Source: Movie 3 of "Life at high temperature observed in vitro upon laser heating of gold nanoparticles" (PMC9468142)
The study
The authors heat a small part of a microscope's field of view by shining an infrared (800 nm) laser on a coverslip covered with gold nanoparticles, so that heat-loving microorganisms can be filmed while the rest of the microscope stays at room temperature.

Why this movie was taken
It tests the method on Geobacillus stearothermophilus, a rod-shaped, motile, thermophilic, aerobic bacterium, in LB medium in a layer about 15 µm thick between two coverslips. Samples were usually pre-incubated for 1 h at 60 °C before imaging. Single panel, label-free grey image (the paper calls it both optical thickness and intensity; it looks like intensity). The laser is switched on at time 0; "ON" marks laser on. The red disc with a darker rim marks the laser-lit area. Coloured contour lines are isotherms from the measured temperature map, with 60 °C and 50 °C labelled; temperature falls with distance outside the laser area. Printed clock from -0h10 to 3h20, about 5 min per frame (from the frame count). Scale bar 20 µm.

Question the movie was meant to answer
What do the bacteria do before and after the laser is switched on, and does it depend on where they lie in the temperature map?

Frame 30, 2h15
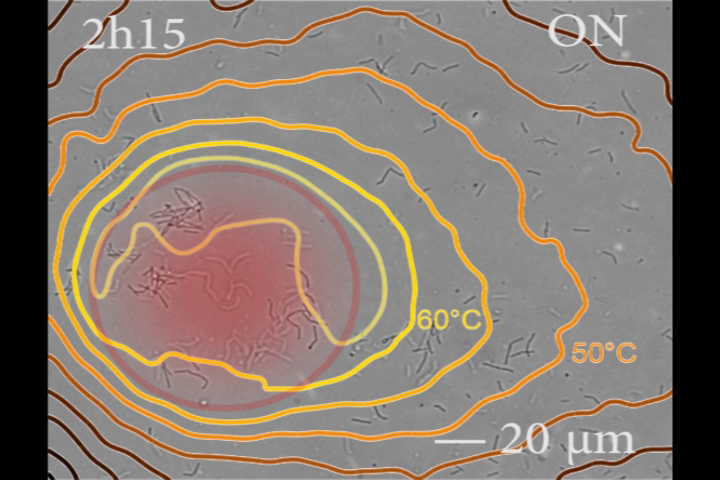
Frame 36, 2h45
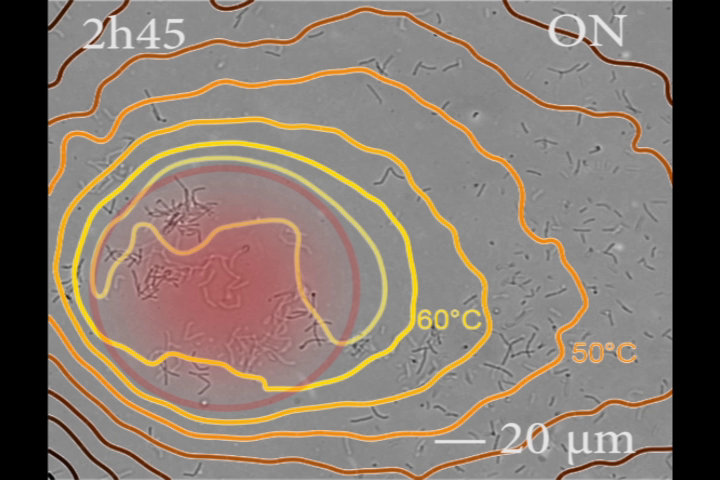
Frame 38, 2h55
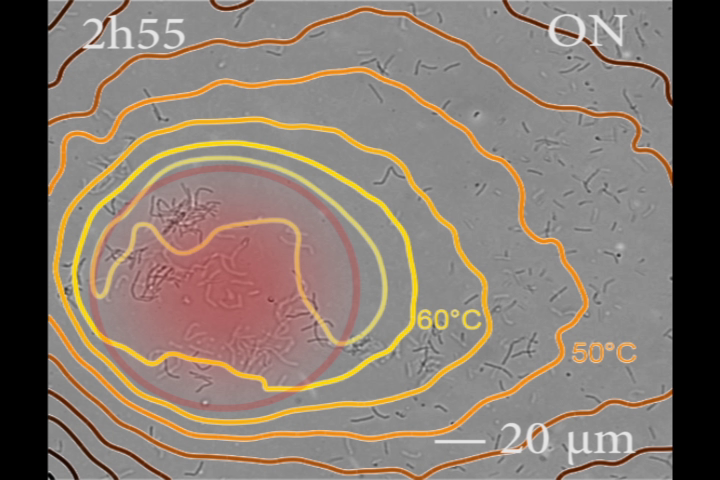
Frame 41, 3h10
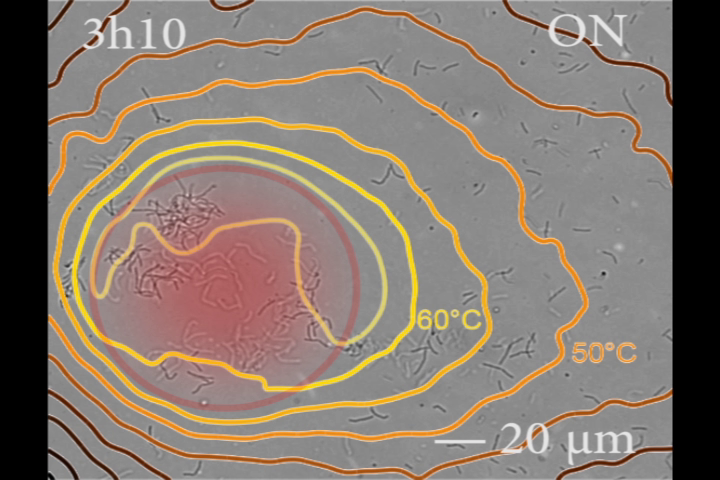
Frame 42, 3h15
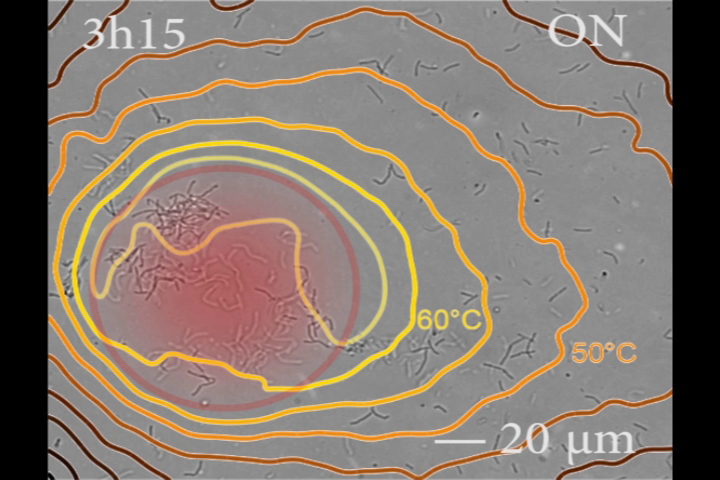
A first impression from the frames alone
A delayed, passing crowd of short free rods travels slowly along the 50 °C region, more than two hours after heating began. Seen: few loose rods lie here at 2h15. Their number rises from about 2h20 and peaks near 2h45-2h50. The densest part then shifts along the contour, by about 15 µm in ten minutes in my earlier estimate, and most are gone by 3h10. The liquid just outside 60 °C stays sparser. Known: bacteria can form travelling bands along gradients of oxygen or nutrients that they consume, and thermotaxis exists in other species. Inference: daughters leaving oxygen-poor hot colonies may collect where oxygen, temperature and motility balance. A slow convection roll, or a pulse of cells from outside the field, would look the same. The long delay and transience are not explained by temperature alone, because the heating appears constant.

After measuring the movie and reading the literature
A passing crowd of loose bacteria, cause unknown
In one film, more than two hours after a small spot was heated, a temporary crowd of loose heat-loving bacteria passed up the cooler right side of the picture in about 40 minutes; where it came from and what moved it cannot be told from the film.

Why the crowd forms cannot be settled here: at 5 min per frame rods cannot be tracked, nothing serves as a flow tracer, and neither oxygen, other depths nor the surroundings were filmed.

What is seen is one crowd in one movie. Geobacillus stearothermophilus is a motile aerobe; most cells here are stuck to the glass, and those in the hot disc grow into colonies. Objects that do not stay put rose on the right from about 12 per frame to 78 at 2h50 and fell to about 23 by 3h10-3h15, with the same peak time in 5 of 5 detection settings. Half-maximum occupation moves from 2h25-2h40 at the bottom to 2h50-3h05 at the top. Adherent cells keep constant contrast and position, so focus and stage drift do not explain it.

Several measurements limit this. The two lowest bins are not ordered in time; speed ranges from 1.7 to about 7 µm/min by method; counts stay above baseline and rise again in the last frame. Loose rods were also common in the first minutes. Their short length is unproven.

The crowd lies mainly at 45-50 °C, also at 50-55 °C, and reaches liquid below 45 °C last. It does not follow the 50-55 °C band round: the top-middle part held 0, 0 and 0 rods while the upper right held 7, 13 and 10. At 45-50 °C the same comparison is too small to decide.

My best guess is a pulse of cells from outside the field (about 60%, inference), by slow drift through a chamber with a hole or by group swimming. A band steered by self-made oxygen gradients remains possible: oxygen comes from the hole and fast growth of hot colonies ends after about two hours. Its limited width is weak support, being near that of an even spread. Daughters leaving hot colonies, and cells arriving from another depth, are not excluded.

It was not clearly repeated in 2 other movies measured. Movie 4 ends too early. Movie 1 has a lower-right rise that outlasts a whole-field jump near a laser step, so it is ambiguous.

Nothing I read in the paper mentions it; Fig. 3 shows 2h20 and 3h20, either side of it. Fig. S6, a starting frame, was not opened as an image. The nearest opened paper, PMC8536744, shows delayed travelling bands of E. coli in a thin channel. What is left is one unexplained case in a thermophile beside a heated spot.

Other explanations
1. Self-generated oxygen or nutrient band of swimmers (about 25%, included above). For: aerobe, oxygen from a hole, no growth beyond about 1.1 mm from it; fast growth of hot colonies saturates after about 2 h; bands are known in E. coli. Against: no oxygen data or tracks. The crowd's half-width (SD 31-39 µm) is weak support, since an even spread over the measured strip would give about 43 µm.
2. Daughters leaving hot colonies and gathering at a preferred temperature (about 15%). Against: order by position; 0, 0, 0 rods in top-middle 50-55 °C. Not excluded: continued growth of the colonies could hide a loss of cells, and most of the crowd does lie at 45-50 °C.
3. Cells settling or rising from another depth (about 10%). Untested.
4. Thermophoresis as the cause (about 5%). May explain sparse liquid near 60 °C, not a delayed pass.
5. Convection roll (about 5%). The thin layer was chosen to suppress it.
6. Detachment or focus change (about 5%). Against: steady contrast.

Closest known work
Nearest, PMC8536744 (opened, keyword passages): E. coli in a thin microchannel; a transient density peak passes the field after hours, explained as a chemotactic travelling band. Same: delayed, temporary peak in a thin layer. Differs: mesophile, no heating, tracked swimmers. What is left as new: one such passing crowd of a thermophile beside a laser-heated spot, mechanism unproven.
PMC12541401 (opened, keyword passages): E. coli in flat drops forms an immotile core and motile shell through oxygen use; not a passing crowd.
PMC5516866, B. subtilis aerotaxis, and PMC5578741, E. coli thermotaxis (abstract openings only).

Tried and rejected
Best-shift correlation between frames: none above 0.14 in frames 34-39, within ±24 by ±40 px; turning rods, or larger moves, would escape it. Rod alignment: weak, 0.06-0.24. Dots as flow tracers: not traceable; one at about (604,273) is fixed from 3h05 on. Crowd width as proof of a steered band: dropped, too close to the value for an even spread. Centroid speed: clipped by the field. Focus change: contrast flat.

